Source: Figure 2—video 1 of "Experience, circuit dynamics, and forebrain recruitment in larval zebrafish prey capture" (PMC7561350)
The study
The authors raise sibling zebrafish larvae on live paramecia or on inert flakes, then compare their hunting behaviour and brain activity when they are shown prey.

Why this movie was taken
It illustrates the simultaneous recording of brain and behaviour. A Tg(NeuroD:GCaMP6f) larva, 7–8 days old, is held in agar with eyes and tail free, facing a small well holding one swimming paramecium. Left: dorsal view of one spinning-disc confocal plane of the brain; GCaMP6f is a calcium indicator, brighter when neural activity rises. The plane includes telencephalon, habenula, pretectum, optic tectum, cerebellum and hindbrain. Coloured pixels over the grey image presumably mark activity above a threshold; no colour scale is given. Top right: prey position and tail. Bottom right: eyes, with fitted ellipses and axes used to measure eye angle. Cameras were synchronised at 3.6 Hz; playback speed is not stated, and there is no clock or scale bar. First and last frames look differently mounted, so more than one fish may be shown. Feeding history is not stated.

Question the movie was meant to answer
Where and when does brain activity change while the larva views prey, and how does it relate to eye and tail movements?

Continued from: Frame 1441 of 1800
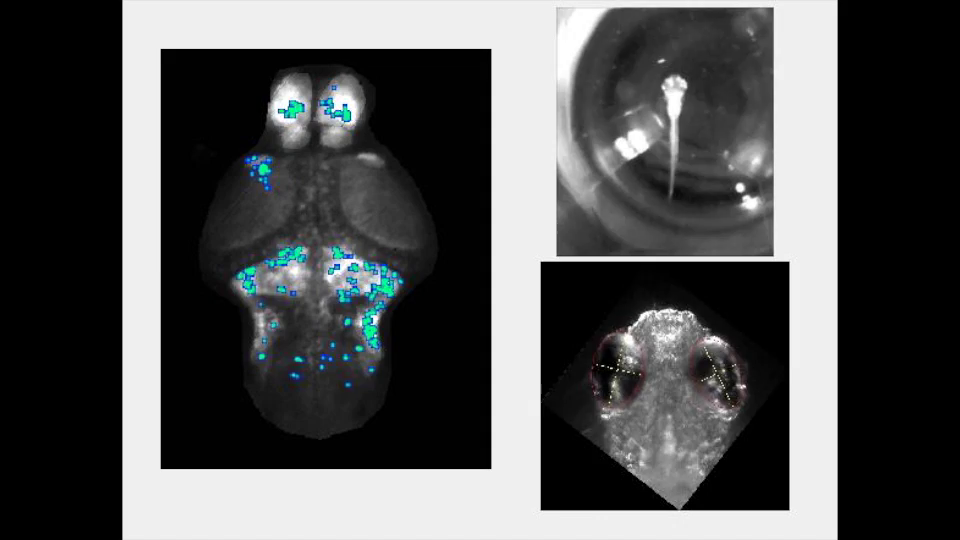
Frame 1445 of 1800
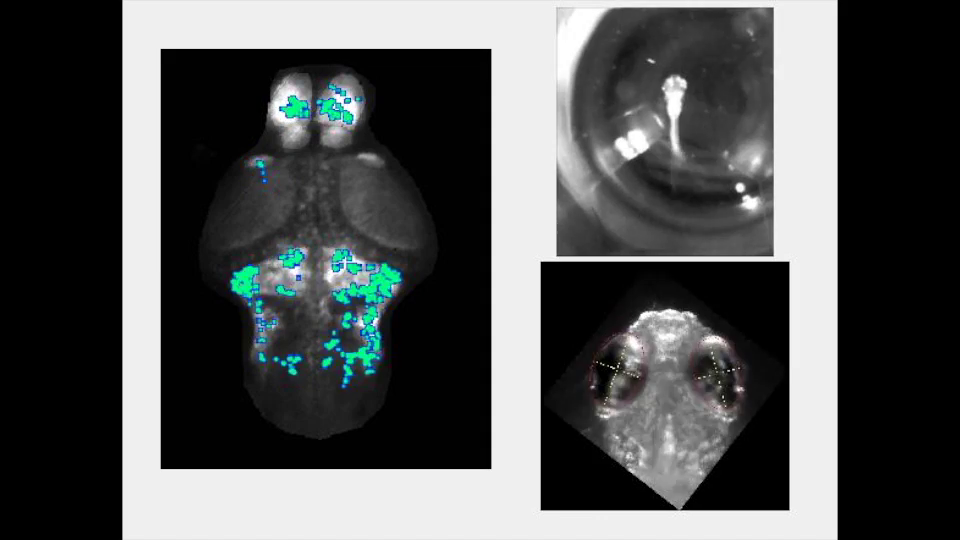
The naive larva escalates from a slight tail bend to vigorous movement, as hindbrain and cerebellum become strongly active while its visual response dies away. The far half of the tail has blurred out of view, which fits rapid beating, and what remains curves slightly right. Lateral cerebellum fills in on both sides, and hindbrain activity spreads caudally, still most strongly on the right. Motor networks are probably driving the tail while granule cells receive movement-related input; the slow calcium signal may also be accumulating. Tissue shift remains possible, because the grey brain image is a fixed reference that would not show the head moving.

Telencephalic clusters grow too, perhaps reflecting arousal or motor state. The left pretectal-anterior tectal group shrinks to a few spots, and the right tectum stays silent despite a probable paramecium ahead and left, so ongoing tectal activity in this plane does not appear to sustain the movement. The left eye turns further nasally as the right relaxes outward, partly reversing the leftward gaze shift. Both are now moderately inturned, but overall convergence has not increased, favouring swimming or struggling over a strike.

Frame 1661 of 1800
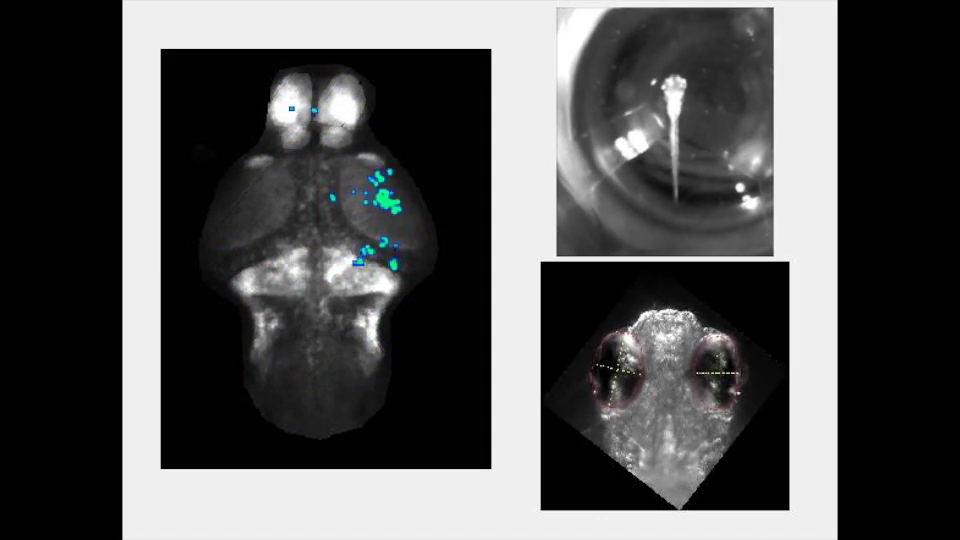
The naive larva stops moving and returns to quiet watching, then registers prey again without hunting. Its tail is soon straight and cerebellar activity vanishes within about ten frames, which ties that activity more closely to the vigorous swimming or struggling. Lateral hindbrain fades more slowly, and telencephalic activity peaks after the tail has straightened and lingers longest, perhaps an arousal state or slow calcium decay.

Prey to the right of the head accompanies a small lateral left tectal group, as crossed input predicts. When the paramecium then approaches from ahead on the left, a right pretectal group activates, followed by a medial right tectal column as prey comes close to the left of the head. The tectum falls almost silent while prey swims far off to the right, perhaps too small an image to drive it. Both eyes then shift rightward, the left nasally and the right to parallel, with cerebellum and hindbrain nearly silent. So cerebellar activity in this plane does not accompany every eye movement.

Finally, prey close to the left of the head activates the right tectal neuropil, where retinal axons meet tectal dendrites, and cells along the tectum's posterior edge. The left eye has partly relaxed, so this strong visual response brings no convergence.

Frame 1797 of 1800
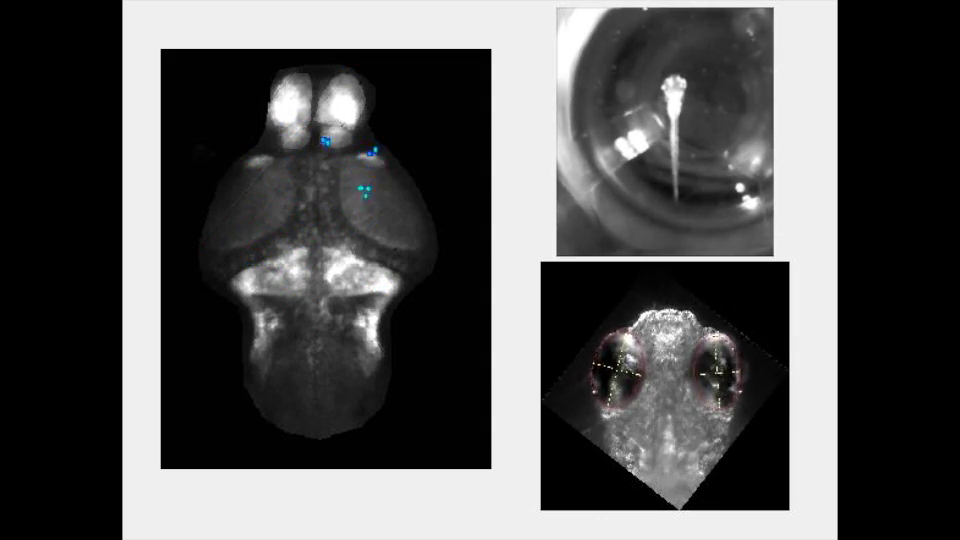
The naive larva ends the movie with its visual map working well but uncoupled from hunting. While the probable paramecium is still to the left of the head, activity in the right tectum gathers into one compact neuropil patch with a small group of cells beside it, nearer the midline. This probably reflects retinal axons and tectal dendrites in the neuropil, paired with cell bodies in the periventricular layer. As prey swims ahead and across to the far right, both eyes shift leftward and the tectum falls nearly silent.

When the speck comes close on the right, the left tectum produces almost a mirror image: a large neuropil patch with medial cells, which lasts while prey lingers there. During this response the right eye swings back to parallel. The patch shifts forward as prey moves toward the snout, and once prey is ahead on the left it fades while right pretectal neurons switch on. The matched sequence strongly supports crossed, topographic retinal input.

Throughout, the eyes never converge and the tail stays straight, with almost no hindbrain activity. Detection therefore seems intact, so the missing step probably lies downstream, though one fish cannot show that inexperience is the cause. The last few right anterior spots are what remains of that final pretectal response.

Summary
Zebrafish larvae detect prey through crossed retinal input to the pretectum and optic tectum; known circuits pass this to hindbrain networks that converge the eyes and bend the tail.

In the first larva, which the title card calls experienced, tectal-pretectal activity usually appeared opposite the paramecium and shifted with it. It converged its eyes with a tail movement five times: twice before 309, twice between 309 and 525, and at 625. The bout just before 525 went furthest: right pretectum and cerebellum activated, the tail bent toward prey, and vigorous beating followed as prey reached the snout. A large tail sweep just after 725 was different, with strong cerebellar, hindbrain and telencephalic activity but no convergence.

The naive larva (title at 897) also mapped prey. It started with both eyes inturned and made several tail bends toward prey (between 941 and 1373), but no equally sharp convergence. A left pretectal response and a leftward gaze shift preceded a slight bend by 1441, then vigorous movement at 1445. Afterwards strong tectal responses left the tail straight, and the movie ended quietly at 1797.

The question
The movie answers the question partly. Where: pretectum and tectum opposite the prey respond most consistently, farther back in the tectum as prey moves to the side (309–621, 1661–1797). Lateral cerebellum activates with most convergences and tail bends in both fish, with hindbrain in the strongest movements. When: before some convergences the pretectum opposite prey switches on just ahead of the eyes; the study's own averages over convergence events show the same. How it relates to behaviour is less fixed: many tectal responses evoke no movement (721, 1661, 1797), and one early convergence came with little tectal activity. At 3.6 Hz, with slow calcium signals and a single plane, causal order is unresolved. Tissue shift cannot be checked, because the grey brain image is a fixed reference. One fish of each kind cannot show an effect of experience.

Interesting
Converged eyes outlast tectal activity. Between 309 and 525 the eyes stay converged for about 95 frames, partly with the tectum nearly silent, and again after 625. The tectum may trigger convergence while other circuits hold it; the nucleus isthmi, needed to sustain hunting sequences (PMC6557330), is one candidate. Fairly sure of the observation, less of the mechanism; other planes could stay active. Test with fast volumetric imaging and by silencing the tectum after convergence begins.

Two kinds of movement. Some tail bends come with convergence and usually pretectal activity; others come with both eyes turning the same way and no convergence (309, and between 525 and 621). Hunting and ordinary turning may use separate commands that share the cerebellum. Moderate confidence. Test by sorting many bouts by eye movement and comparing pretectal and hindbrain activity.

Telencephalic activity outlasts movement. In both fish it grows with vigorous movement (725–893 and 1445) and lingers after the tail straightens and the cerebellum quiets. It could reflect arousal, or slow indicator decay. Moderate confidence in the observation. Test across many bouts with calcium-insensitive fluorescence controls, then by telencephalic silencing.

